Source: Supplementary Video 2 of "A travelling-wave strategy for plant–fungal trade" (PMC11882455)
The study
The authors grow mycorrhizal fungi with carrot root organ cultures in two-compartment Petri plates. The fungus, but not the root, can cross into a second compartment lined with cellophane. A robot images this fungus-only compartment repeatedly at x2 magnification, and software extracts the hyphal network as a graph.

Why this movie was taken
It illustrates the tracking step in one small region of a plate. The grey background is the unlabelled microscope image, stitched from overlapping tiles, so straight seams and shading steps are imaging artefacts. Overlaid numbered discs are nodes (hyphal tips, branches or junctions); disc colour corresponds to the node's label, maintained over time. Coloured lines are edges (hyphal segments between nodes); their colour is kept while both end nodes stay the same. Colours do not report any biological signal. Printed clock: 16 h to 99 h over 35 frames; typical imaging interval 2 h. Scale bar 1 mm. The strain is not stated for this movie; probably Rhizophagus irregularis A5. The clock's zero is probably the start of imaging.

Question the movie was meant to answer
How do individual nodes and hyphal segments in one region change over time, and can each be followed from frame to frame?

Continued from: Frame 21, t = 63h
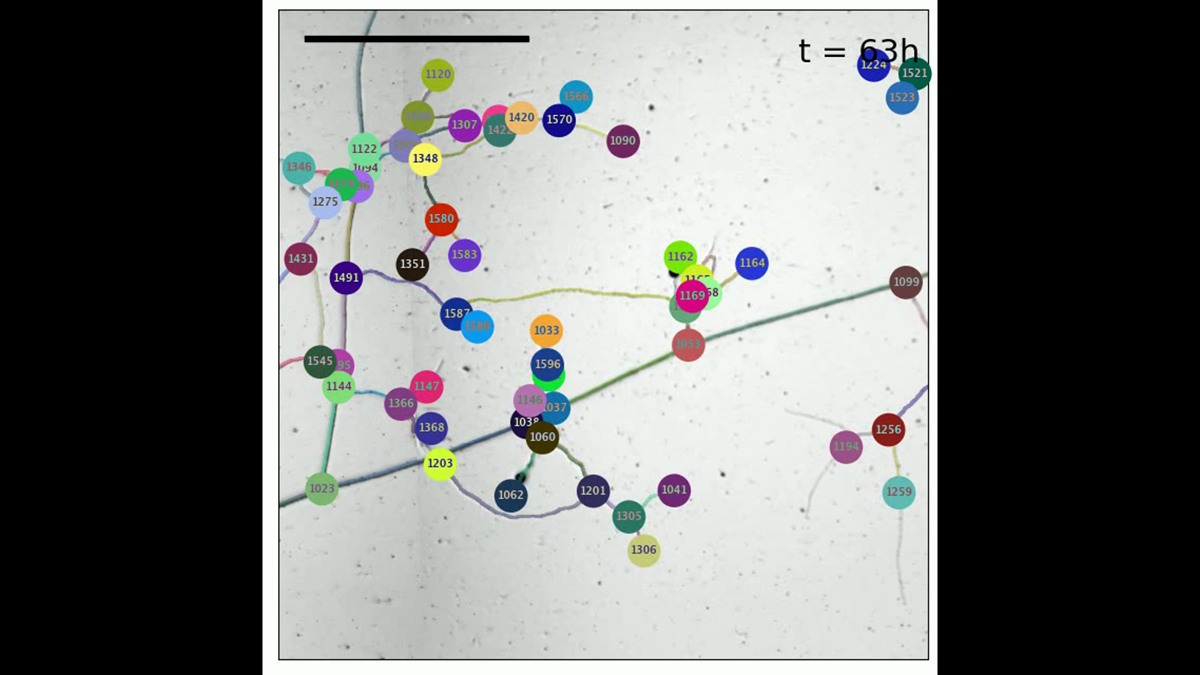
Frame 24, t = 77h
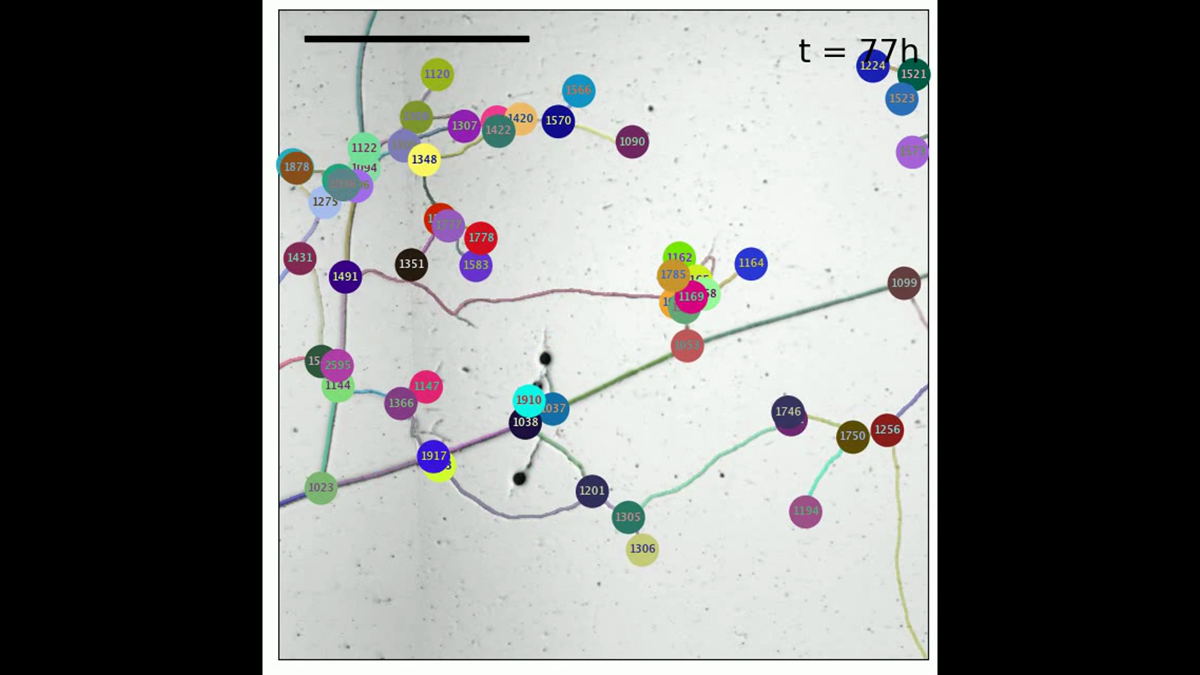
The fungus is now building bridges and stores here more than opening new ground. Tip 1041 held still from 63 to 65 h, then ran about 0.16 mm by 67 h. By 77 h, after an unimaged gap, it had covered roughly another 0.5 mm and reached the end of the old side branch of the 1256 hypha, now at 1746, so their paths look continuous. This is probably fusion, giving the original leading hypha a second route to an incoming one, but shared cytoplasm is not visible.

The swelling on lateral 1062 became a sharp, round body about 58 µm wide by 67 h and is no wider at 77 h. Similar bodies sit along lateral 1033. Enlargement followed by a stable round outline, on attached hyphae, makes young spores likely; in other work, branched absorbing structures are also sites of sporulation (PMC12712441). The bodies lie on laterals that barely extend, so lipid may be going into storage rather than tip growth; discs hid when those on 1033 started.

Elsewhere the hypha beyond 1259 left the region, tip 1090 gained only about 0.04 mm, and 1583 lengthened and forked. Node 1351 has not moved since 63 h, but its disc still covers the gap to the loop hypha, so arrest before contact and contact itself cannot be told apart.

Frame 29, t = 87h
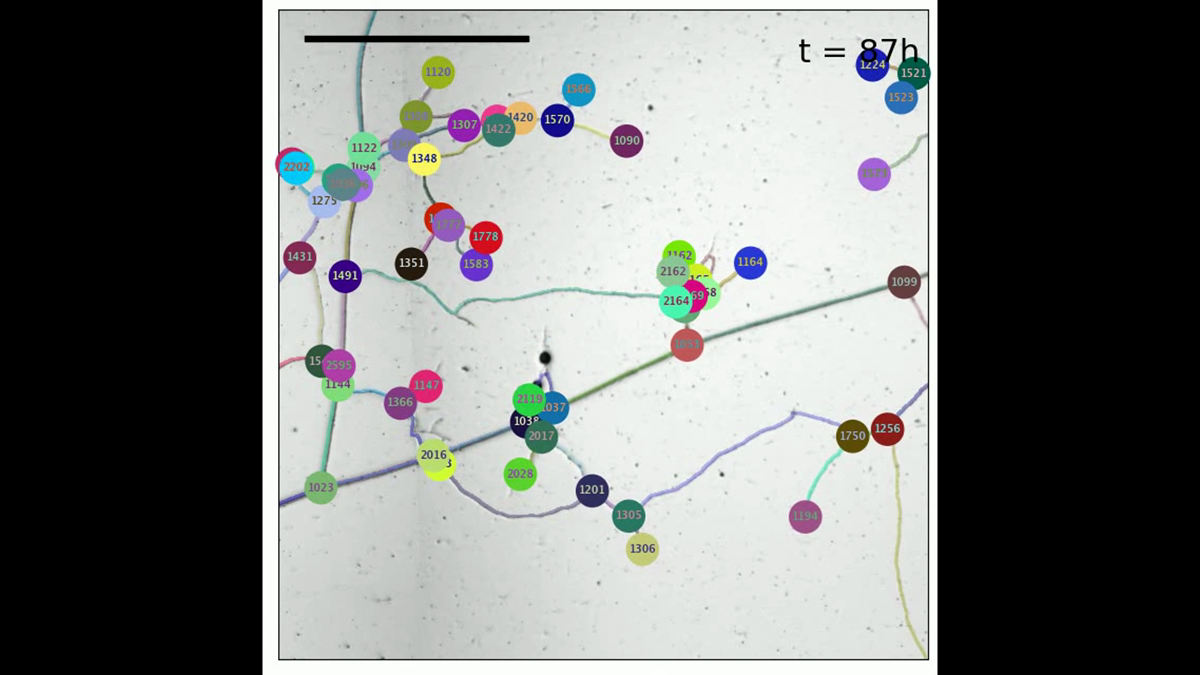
The fungus has nearly stopped extending here and is mainly holding the network it has built. Tip 1573 is the clear exception: it gained about 0.19 mm into open ground at a steady 0.02 mm/h, roughly a tenth of the early leader's rate. Tip 1778 moved about 0.02–0.03 mm. Node 1194 stepped about 0.02 mm in the last frame, but a fine hypha already reached past that point at 63 h, so this is probably detection jitter. Tips 1090, 1351, 1583 and 1164 made no clear advance, so growth has probably been redirected to fronts outside this view or to reserves.

The bridge from 1305 to 1750 persists unbroken, with no hypha growing past the meeting point. The lost 1746 labels therefore fit a lasting connection, most likely fusion.

A dark, round body at the tuft beside 1162, briefly uncovered at 83 h, strengthens the young-spore interpretation there. The exposed body above 1037 stays about 50 µm wide, so it shows no enlargement, although lipid could still be accumulating inside. Nodes 1996 and 1997 merely marked an old spur.

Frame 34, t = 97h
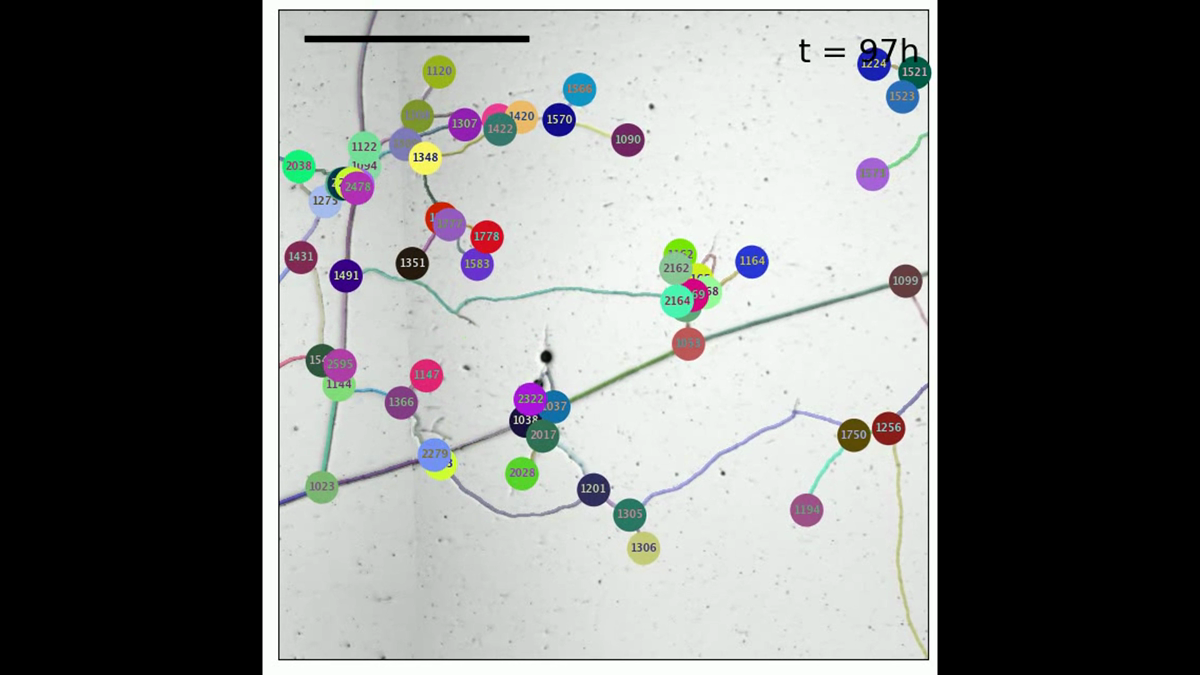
The fungus has stopped extending almost everywhere here, and the network it built now simply persists. Tip 1573, the last clear explorer, gained only about 0.01 mm in 10 h after holding 0.02 mm/h before. Tips 1090, 1351, 1583, 1778 and 1164 stayed fixed relative to the substrate. Node 1194 shifts back and forth by about 0.02 mm with no net advance, which is detection jitter.

No established hypha disappears, and the bridge from 1305 to 1750 and the large loop stay intact. This points to arrested tips on a retained transport network, not to visible dieback. Carbon and vesicles probably now go to fronts beyond this view or to storage; this study's density movie shows the same pattern at colony scale, with tips concentrated in a moving front and hyphal density levelling off behind it. Local phosphorus depletion or mutual inhibition among hyphae could also contribute. The exposed probable spore above 1037 keeps its size, and a smaller dark body sits just below it. Brief nodes 2376 and 2377 only re-detected the old 1031 spur.

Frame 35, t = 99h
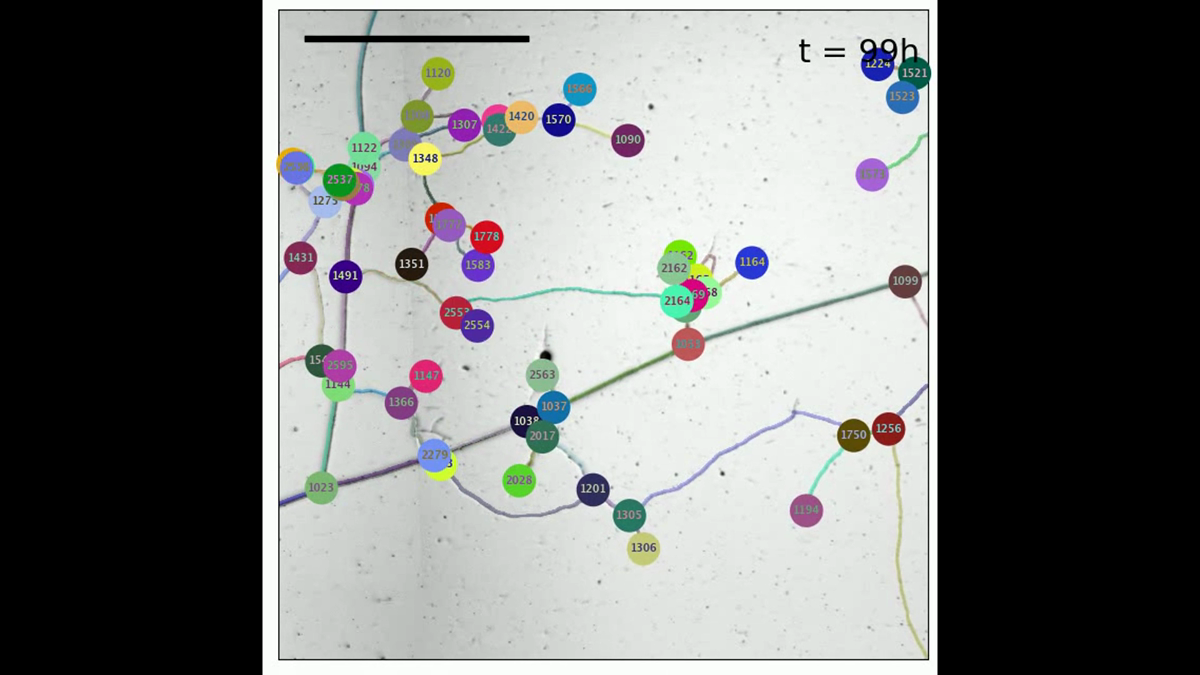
The fungus made no clear growth over these 2 h: tips 1573, 1090, 1351, 1583, 1778, 1164 and 1194 hold their positions, and every established hypha and both main links persist. Tip 2028 shifts by about 0.03 mm, but a faint hypha already ran past its disc at 97 h, so this is probably detection jitter. Nodes 2553 and 2554 again mark the old 1031 spur; splitting that path at the spur changes its segment identity without changing the hypha. Node 2563 now partly covers the probable spore above 1037.

Over the whole movie, leading hyphae crossed bare ground quickly, slower laterals filled in behind, several hyphae met and probably fused, and most tips then arrested. What remains is a looped network that can probably still carry carbon outward and phosphorus back, although streaming is not visible here. Junctions such as 1023 and 1053 stayed followable for many hours, whereas short spurs and crowded tufts kept losing and regaining labels.

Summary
A mycorrhizal fungus colonises ground by polarised growth near hyphal tips, fed from mycelium behind. Carbon ultimately comes from the root and probably travels by cytoplasmic streaming, which is not visible here. At 16 h one hypha had entered bare ground. Its tip, 1000, advanced 0.13–0.19 mm/h and left the region by 37 h, while tip 1005, from a branch formed by 18 h, led a second system that slowed after 27 h. Finer laterals arose close behind both tips; several paused and later resumed, and tuft 1052 ramified by 37 h.

From about 49 h, growth was slower and spread over many tips. Hyphae met: 2595 by 29 h, the large loop by 55–57 h, 1203 and a branch from 1366 on the leading hypha by 57–59 h, and the 1305–1750 bridge by 77 h. These are probably fusions. Round, spore-like bodies became distinct between 59 and 77 h. Tip 1573 alone clearly advanced to 87 h; by 97–99 h extension had almost stopped, leaving a retained, looped network. This fits the described wave of tips with fusions strengthening the network behind it (PMC12712441).

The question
Partly answered. Tips move, branch, pause or meet other hyphae, whereas junctions stay fixed and hyphal paths persist. Tip 1000 is recognisable from 16 to 33 h, junction 1023 from 24 to 99 h, and 1053 from 31 to 99 h, so long-lived nodes can be followed clearly.

Not every node can. Label 1005 jumped to a lateral at 33 h, node 1041 lagged behind its hypha at 39 h, and crowded junctions, tufts and short spurs repeatedly changed labels. Segment identity is still less stable: the path between the leaders' branch systems is one edge at 77 h but split at spur 2553 at 99 h, although the hypha is unchanged. Unimaged gaps and undetected fine branches also limit frame-to-frame tracking.

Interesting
First, several tips stopped where they met another hypha (2595 at 29 h, 1203 and 1328 by 57 h), and a short branch of 1031 pointed at tip 1102 before they joined. This could mean fusion that gives transport alternative routes. I am fairly confident of arrest, moderately of fusion, and only guess at attraction between tips. High-magnification imaging of nuclei or lipid droplets crossing the contacts would test fusion.

Second, laterals paused and restarted: node 1041 crept forward from 59 to 63 h, held still to 65 h, then ran about 0.16 mm by 67 h. Tips may stay competent while waiting for supply or a local cue. The pause is clear, the cause unknown. Imaging streaming and vesicles at paused tips, or severing a neighbouring hypha, could separate these explanations.

Third, round bodies roughly 40–60 µm wide sit on laterals that barely extend. The one on 1062 widened from about 36 µm at 59 h to about 58 µm by 67 h, then stayed that size, so it is a growing fungal structure rather than debris. Spore identity is probable; that carbon goes into spores instead of extension is speculative. Lipid and wall staining would test identity; labelled carbon, with the root supply varied, would test allocation.

